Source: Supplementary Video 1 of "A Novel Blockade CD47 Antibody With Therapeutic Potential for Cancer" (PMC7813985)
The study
The authors made 2C8, a mouse monoclonal antibody against human CD47, and tested it in culture and in mice. CD47 is a surface protein on tumour cells that binds SIRPα on macrophages.

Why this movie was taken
It belongs to the in vitro assays in which macrophages and tumour cells are cultured together. Mouse macrophages are red (the red label is not named) and Raji cells, a human B cell lymphoma line, are green (CFSE, a dye that labels whole cells). The movie is cited for 2C8 treatment; the dose is not stated for it, but the matching still images used 10 µg/ml. It is a single two-colour field, probably from the high-content imaging system used for these assays. The assays ran for 2 h at 37°C, but the movie's duration and frame interval are not given, and no clock or scale bar is visible in the frames supplied.

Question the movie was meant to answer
How do the macrophages and the tumour cells behave towards each other over time with the antibody present?

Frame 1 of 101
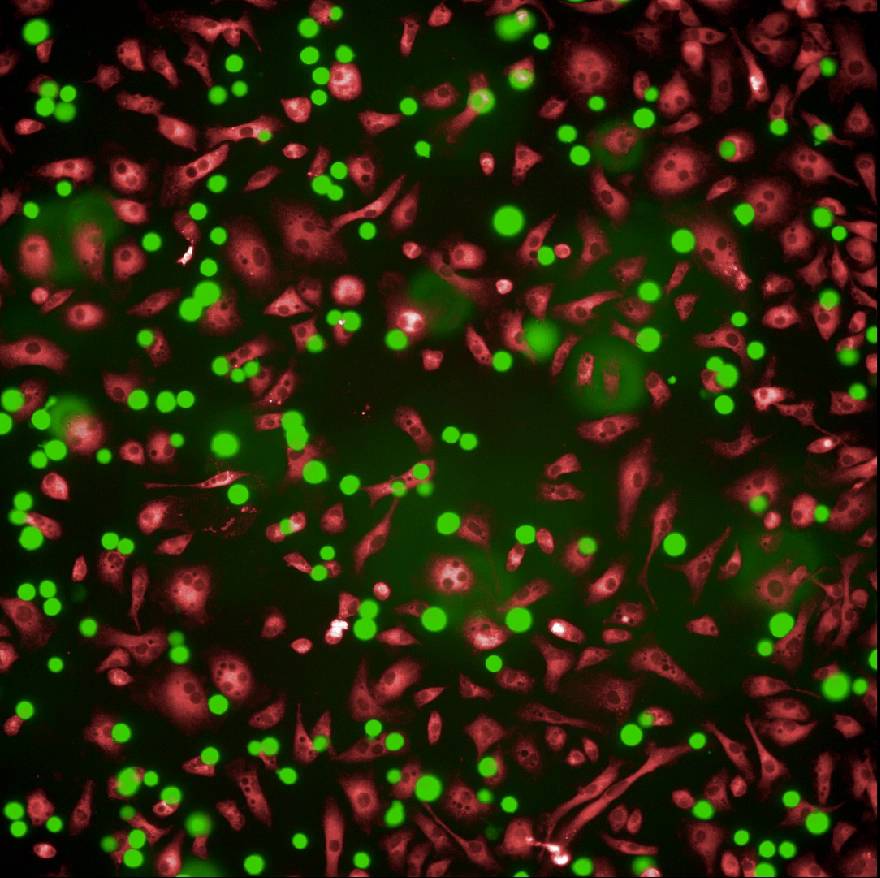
Two cell types share this dish: adherent mouse macrophages, which crawl and engulf, and human Raji lymphoma cells, their potential prey. A macrophage normally weighs opposing signals at each contact. Antibody on the target engages its Fc receptors and drives actin to wrap a phagocytic cup around the prey, whereas CD47 binding to SIRPα recruits SHP-1 and SHP-2 phosphatases, which restrain that machinery. 2C8 should mask CD47 and lift this brake; its Fc end might also supply an "eat" signal, which this movie alone cannot separate from blockade. The experiment asks whether contacts now progress to engulfment.

At this point the macrophages are spread and polarised, many with elongated or triangular bodies and tapering tails, as expected of attached, motile cells. Dark ovals within them are probably nuclei and vacuoles that exclude the label. Most Raji cells remain round, evenly CFSE-filled and apparently intact. Many lie free in the gaps, while others touch macrophage edges, singly or in small clusters. The broad, blurred CFSE discs are probably Raji cells still suspended above the focal plane. A few Raji cells overlap macrophage bodies, but a flat view cannot distinguish lying on top from being inside, so engulfment is not yet established.

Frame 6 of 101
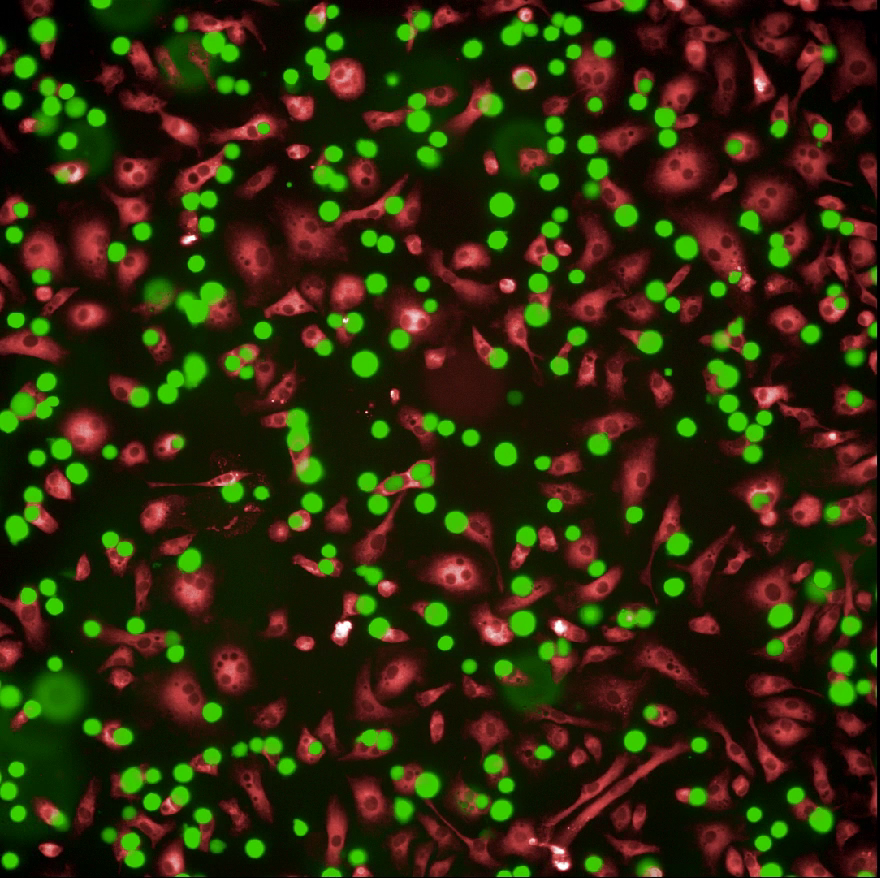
The Raji cells are mainly sedimenting onto the macrophage layer, which multiplies the chances for contact. Sharp CFSE-filled cells accumulate steadily over these frames, while the blurred discs keep changing place as suspended cells sink into focus. Division is an unlikely source, since a lymphoma cell cycle takes far longer than a 2 h assay. Most macrophages stay anchored and change shape only modestly, so gravity seems to bring in more prey than chasing does.

At some contacts the macrophages go further. In the left-centre of the field, one that touched a cluster of three Raji cells now has its labelled cytoplasm around and between them. Near the top edge, a rounded macrophage forms a rim around a Raji cell. These look like phagocytic cups or early engulfment, probably driven by actin-rich membrane advancing over the prey. The CFSE remains bright, so there is no sign of digestion, and closure cannot be confirmed in this flat view. Nor can 2C8's contribution be judged without an untreated control.

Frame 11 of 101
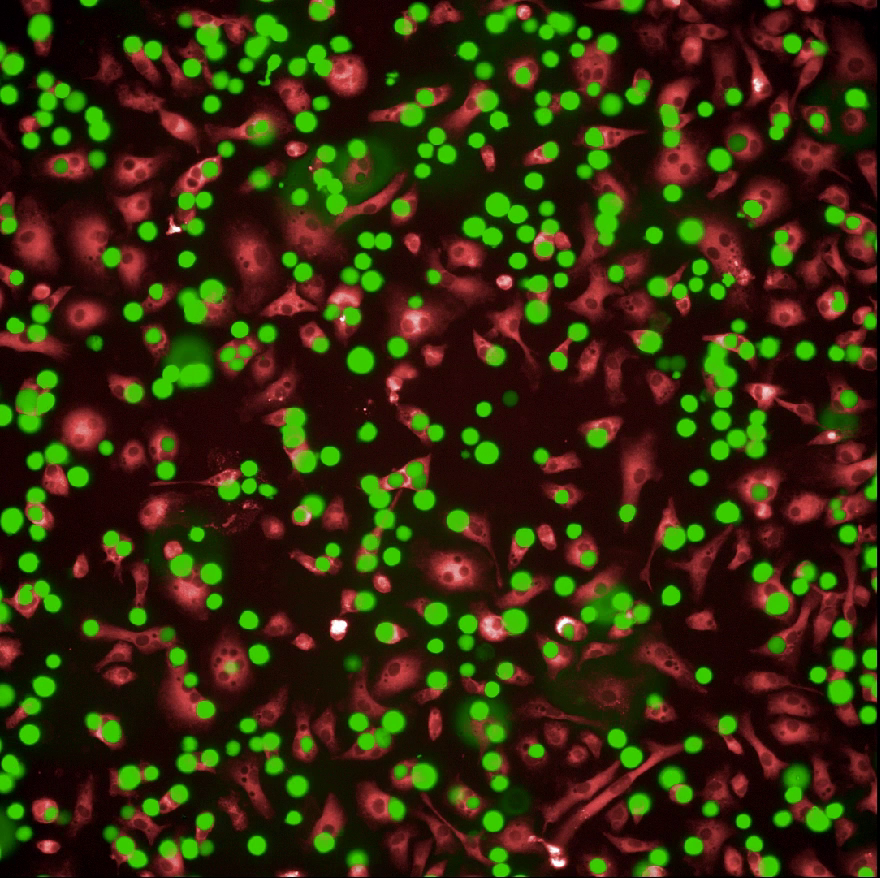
The macrophages are now moving from touching prey to enclosing it at scattered contacts, while Raji cells keep settling faster than they are being taken up; those in view increase by about a third in these five frames. Just above the centre, a compact pair of macrophages acquires a Raji cell, and their cytoplasm then borders it on several sides. Right of the large central gap, another macrophage that held a Raji cell at its lower edge comes to flank it more fully. Both fit membrane being pushed around the prey by actin, probably while receptors bind successive patches of its surface.

The left-centre macrophage now has all three Raji cells of its cluster within its outline, so this contact is stable rather than a passing collision. Near the left edge, a Raji cell already ringed by cytoplasm begins to lose CFSE while free neighbours stay at full signal. This may be the first sign of a sealed phagosome acidifying, since CFSE's fluorescein core dims in acid.

Most macrophages hardly move, and many Raji cells beside them remain round and unengulfed, so contact alone does not ensure rapid uptake. A few sharply outlined but dim Raji cells also lie outside macrophages. They may be leaking CFSE or poorly labelled, so dimness alone should not be read as digestion.

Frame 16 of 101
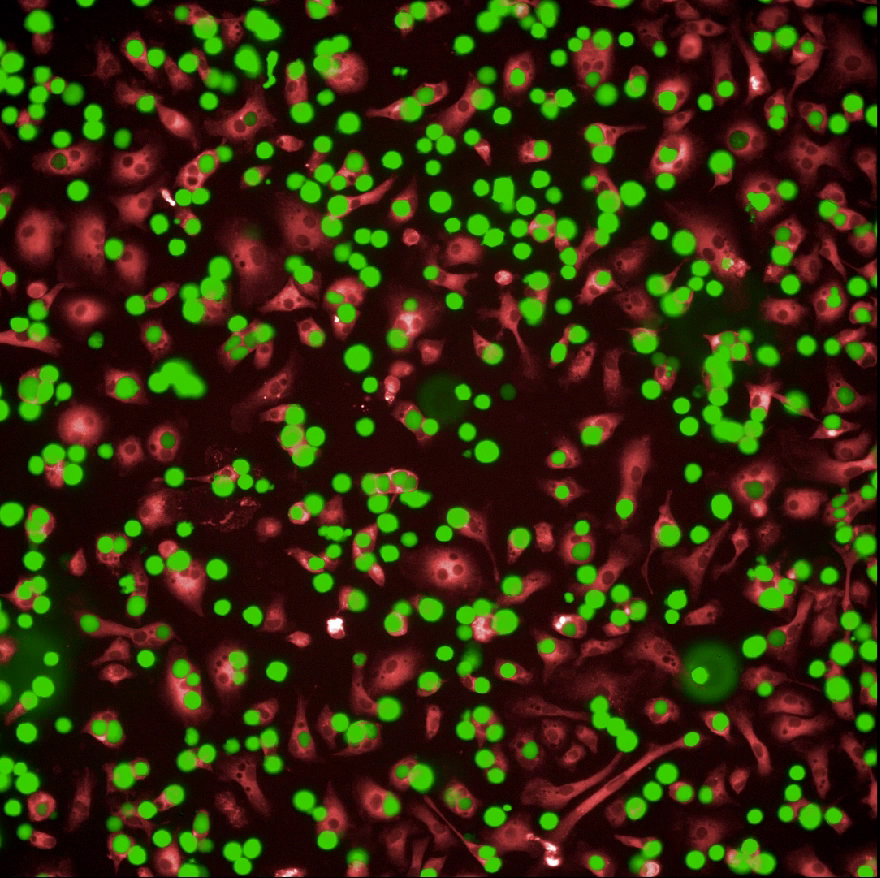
The macrophages keep collecting prey, and the CFSE of Raji cells they already hold now falls at several separate sites. The three Raji cells inside the left-centre macrophage dim together, as does the one ringed near the left edge, while free cells stay bright. In the upper left, a Raji cell that has lain within a macrophage's outline since early on dims to about half. A suspended cell drifts over it briefly, then settles just outside, so the haze is a passing neighbour while the dimming belongs to the held prey. Phagosome acidification would explain all these, and dye leakage from damaged prey remains possible.

Capture goes on. Just below the centre, one macrophage bends its cytoplasm around a row of Raji cells, so a first target does not prevent more. Right of the large gap, a Raji cell first at a macrophage's side now lies over its body, bordered by cytoplasm and slightly dimmer, consistent with a cup advancing and closing.

Fewer hazy, suspended cells remain, and the number of Raji cells has stopped rising, so settling is tapering. Raji cells also form chains and clumps, perhaps through their own adhesion or antibody bridging. Many still lie unengulfed.

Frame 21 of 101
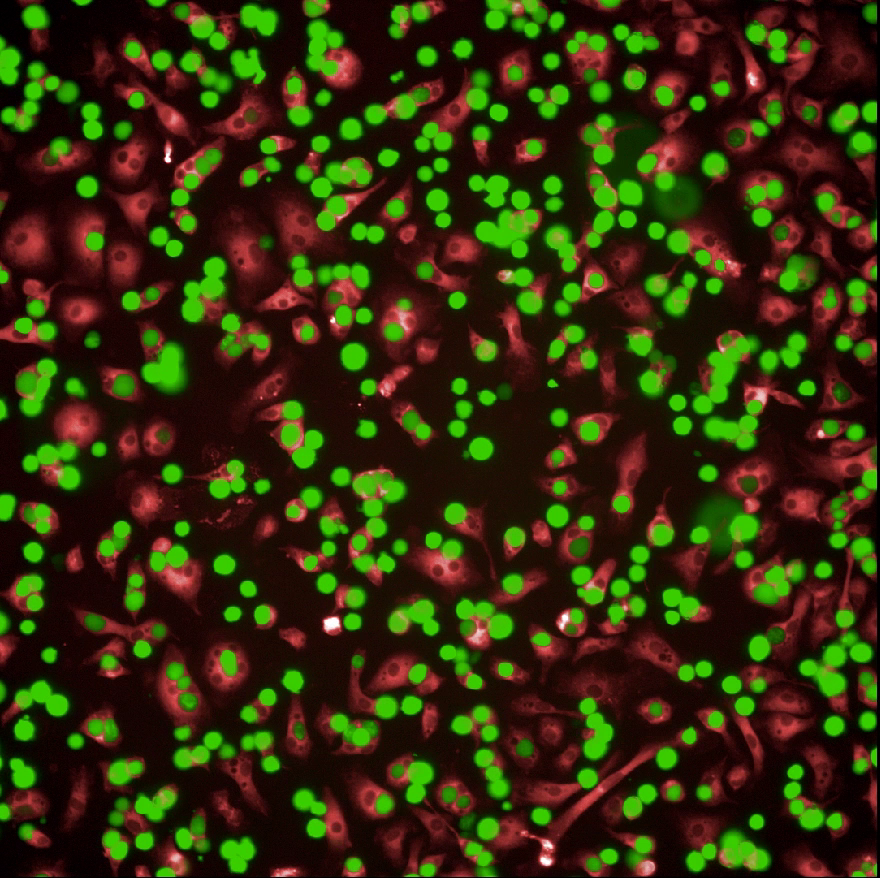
The macrophages continue to process prey as well as capture more, and the fading deepens. Right of centre and below the large gap, one macrophage keeps a Raji cell enclosed in its cytoplasm while that cell's CFSE falls by more than a third. The dim cell in the upper-left macrophage also persists inside its outline and fades further, as does the one near the left edge. Near the lower left edge, a tailed macrophage with a bright Raji cell at one end now shows a dimmer cell within its outline. Phagosome acidification would explain these, as would CFSE loss from a damaged target. General bleaching is less likely, since free Raji cells stay bright, though their signal may be saturated.

Some held Raji cells, in the left-centre macrophage and in the lower left, also turn mottled. Acidification alone would not give such texture; the prey may be condensing or breaking up.

Landing on a macrophage is still not enough. Below centre, a suspended Raji cell comes down onto a broad, vacuolated macrophage, then sits at its edge without a cup. Receptor engagement or that macrophage's readiness may be limiting. A few hazy cells are still arriving, but the number of Raji cells barely changes, so sedimentation is nearly over.

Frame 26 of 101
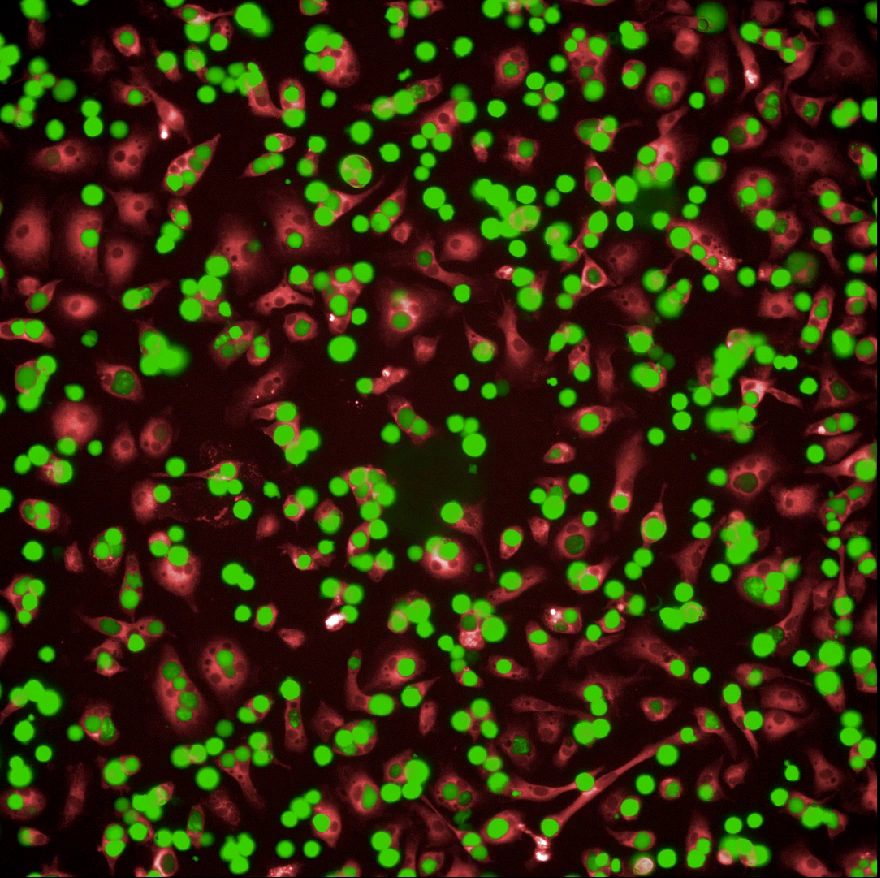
Several macrophages are probably maturing phagosomes, because CFSE keeps fading in Raji cells they hold while free neighbours stay bright. The clearest new case is a triangular macrophage to the right of centre, whose cytoplasm keeps bordering its Raji cell as the CFSE dims late in the interval. Prey also dims within macrophages near the top and lower left. Similar fading at separate sites makes a drifting suspended cell a weaker explanation, and fits acidification as proton pumps load the phagosome, though dye leakage remains possible.

Capture continues alongside this. The elongated macrophage in the lower left, which already held a row of three, takes in a fourth Raji cell that had been lying just below it; the newcomer is already mottled by the end. One macrophage above centre now looks like a rounded body packed with several. Below centre, the broad macrophage that showed no cup now has a Raji cell well over its body with brighter cytoplasm beside it, so that contact may have been slow rather than unproductive. Many Raji cells still remain outside.

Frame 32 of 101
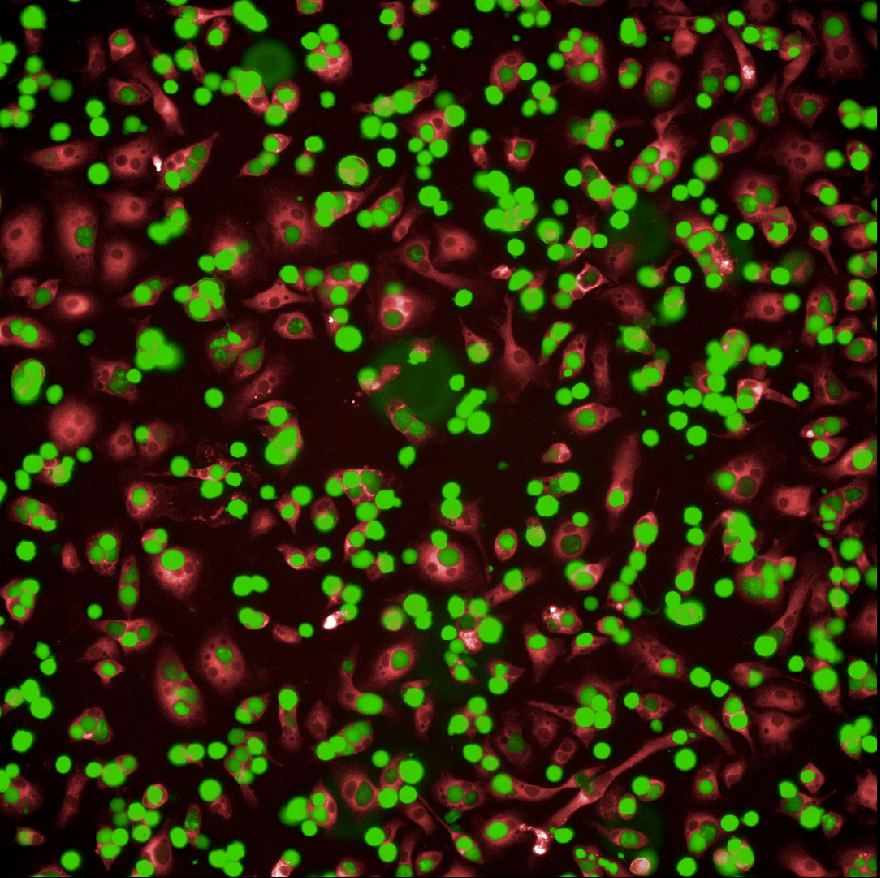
The macrophages are running capture and prey processing side by side, so a first meal does not yet seem to exhaust them. Right of centre, a broad macrophage already holding a dim Raji cell now has a second, still bright one overlapping its edge where before it only had a neighbour. That brightness difference fits phagosomes of different ages. In the upper left, another broad macrophage's Raji cell goes from bright to dim while staying within its outline, adding a further site of probable acidification. Dim prey also persists in the bipolar macrophage above centre as that cell shifts and changes shape, which favours internalisation.

In the lower left, the row of four Raji cells in the elongated macrophage stays inside its outline, but the cells are now dimmer and press against each other.

Several macrophages near the left edge remain empty, with few free Raji cells beside them, so local encounter probably limits uptake there. Elsewhere, abundant bright Raji cells remain outside.

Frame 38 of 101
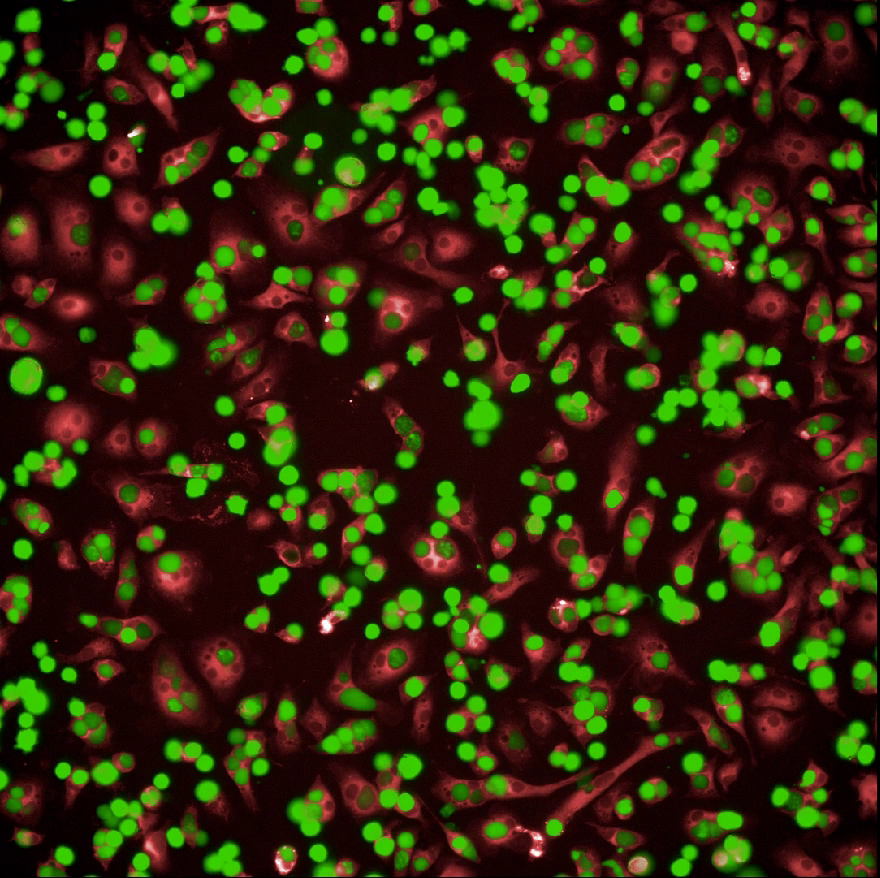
The macrophages keep feeding while their earlier prey matures, so uptake is now mostly serial. Right of centre, the broad macrophage with a dim first meal now holds its second Raji cell within its outline, and that cell's CFSE has dimmed too. This supports the staggered-phagosome reading. Below centre, a macrophage's large Raji signal fades and becomes mottled, while its own label brightens in strips between rounded compartments, probably cytoplasm squeezed between phagosomes. In the upper left, another macrophage now extends its cytoplasm between a compact cluster of still-bright Raji cells.

At the left edge, a previously empty macrophage gains a Raji cell over its body, consistent with encounter having limited uptake there. Contact still does not guarantee engulfment: a Raji cell reaches the branched macrophage beside the central gap and remains at its edge. Large hazy discs are scarce and the total number of Raji cells is no longer rising, while bright ones are becoming fewer. Settling has therefore largely ended, and uptake, not supply, now sets how many bright cells remain. Free Raji cells in the gap bunch into a clump.

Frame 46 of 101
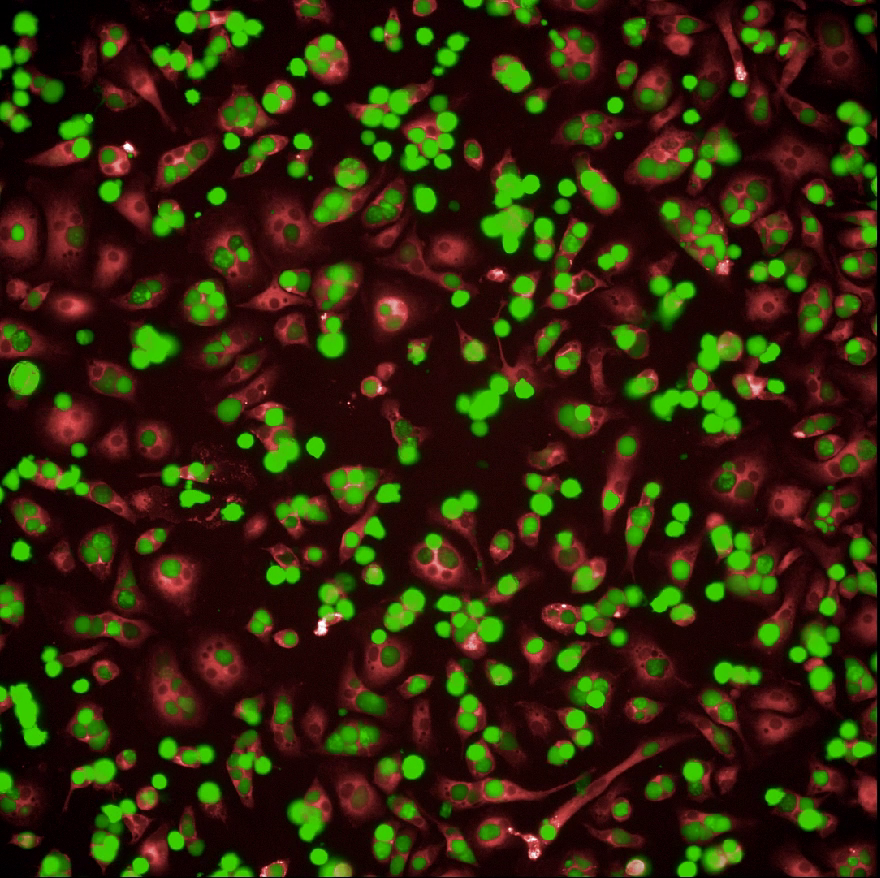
The macrophages continue to take prey one after another, and the elongated one right of centre shows the sequence most completely. It already held a Raji cell at its lower end. A free Raji cell then reaches its opposite tip, acquires a rim of cytoplasm and dims while staying within the outline, which fits capture, closure and early phagosome acidification. One macrophage can therefore apparently build a new cup far from an older meal, probably by local actin assembly.

In the upper left, the cluster I assigned to one macrophage now resolves into probably two, the broader one holding several dimmer Raji cells. Right of centre, prey in the broad macrophage has become mottled as well as dim, perhaps because its contents are condensing or breaking down; acidification alone would not explain the texture.

The branched macrophage beside the central gap still has its Raji cell at the edge without visible enclosure, despite prolonged contact. The clump nearby also remains outside, so uptake is still uneven between macrophages.

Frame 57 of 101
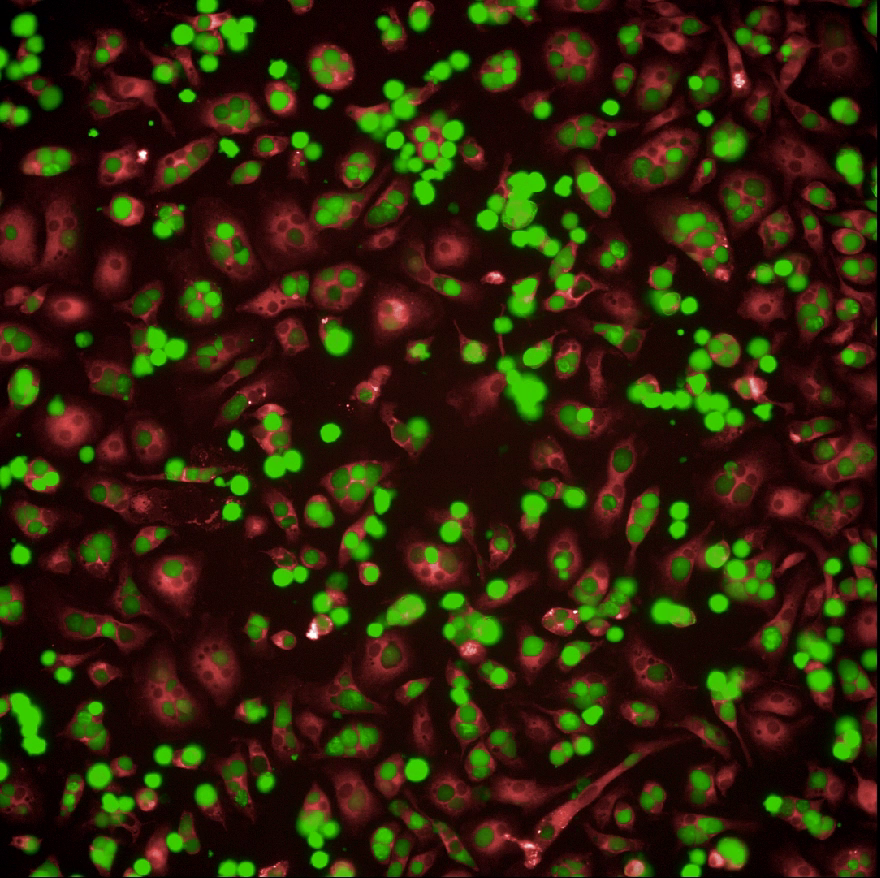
The macrophages actively reach for prey, and this matters more now that little is settling: most remaining targets already lie among them. In the upper left, one with several dim Raji cells inside spreads a thin sheet toward a free Raji cell that barely moves, contacts it at its extended edge, then draws it within its outline. The sequence fits an actin-driven protrusion becoming a cup, followed by actomyosin or microtubule-based inward transport. A mottled Raji cell already inside it turns smooth and dimmer meanwhile, so mottling can be a passing stage.

The branched macrophage beside the central gap also changes: it flattens into a broad sheet under the clump and emerges on the other side. The clump stays bright and unenclosed, so this is spreading, perhaps an attempt at a target too large to wrap. The Raji cell that had rested at its edge leaves it and lodges against a small neighbouring macrophage, so a long contact can be given up.

Processing continues. The elongated macrophage right of centre now has dim prey at both ends. In two long macrophages near the lower edge, an enclosed Raji cell loses much of its CFSE within one frame, unlike the gradual fading elsewhere; sudden acidification or rupture of the prey could do this. Many Raji cells remain outside.

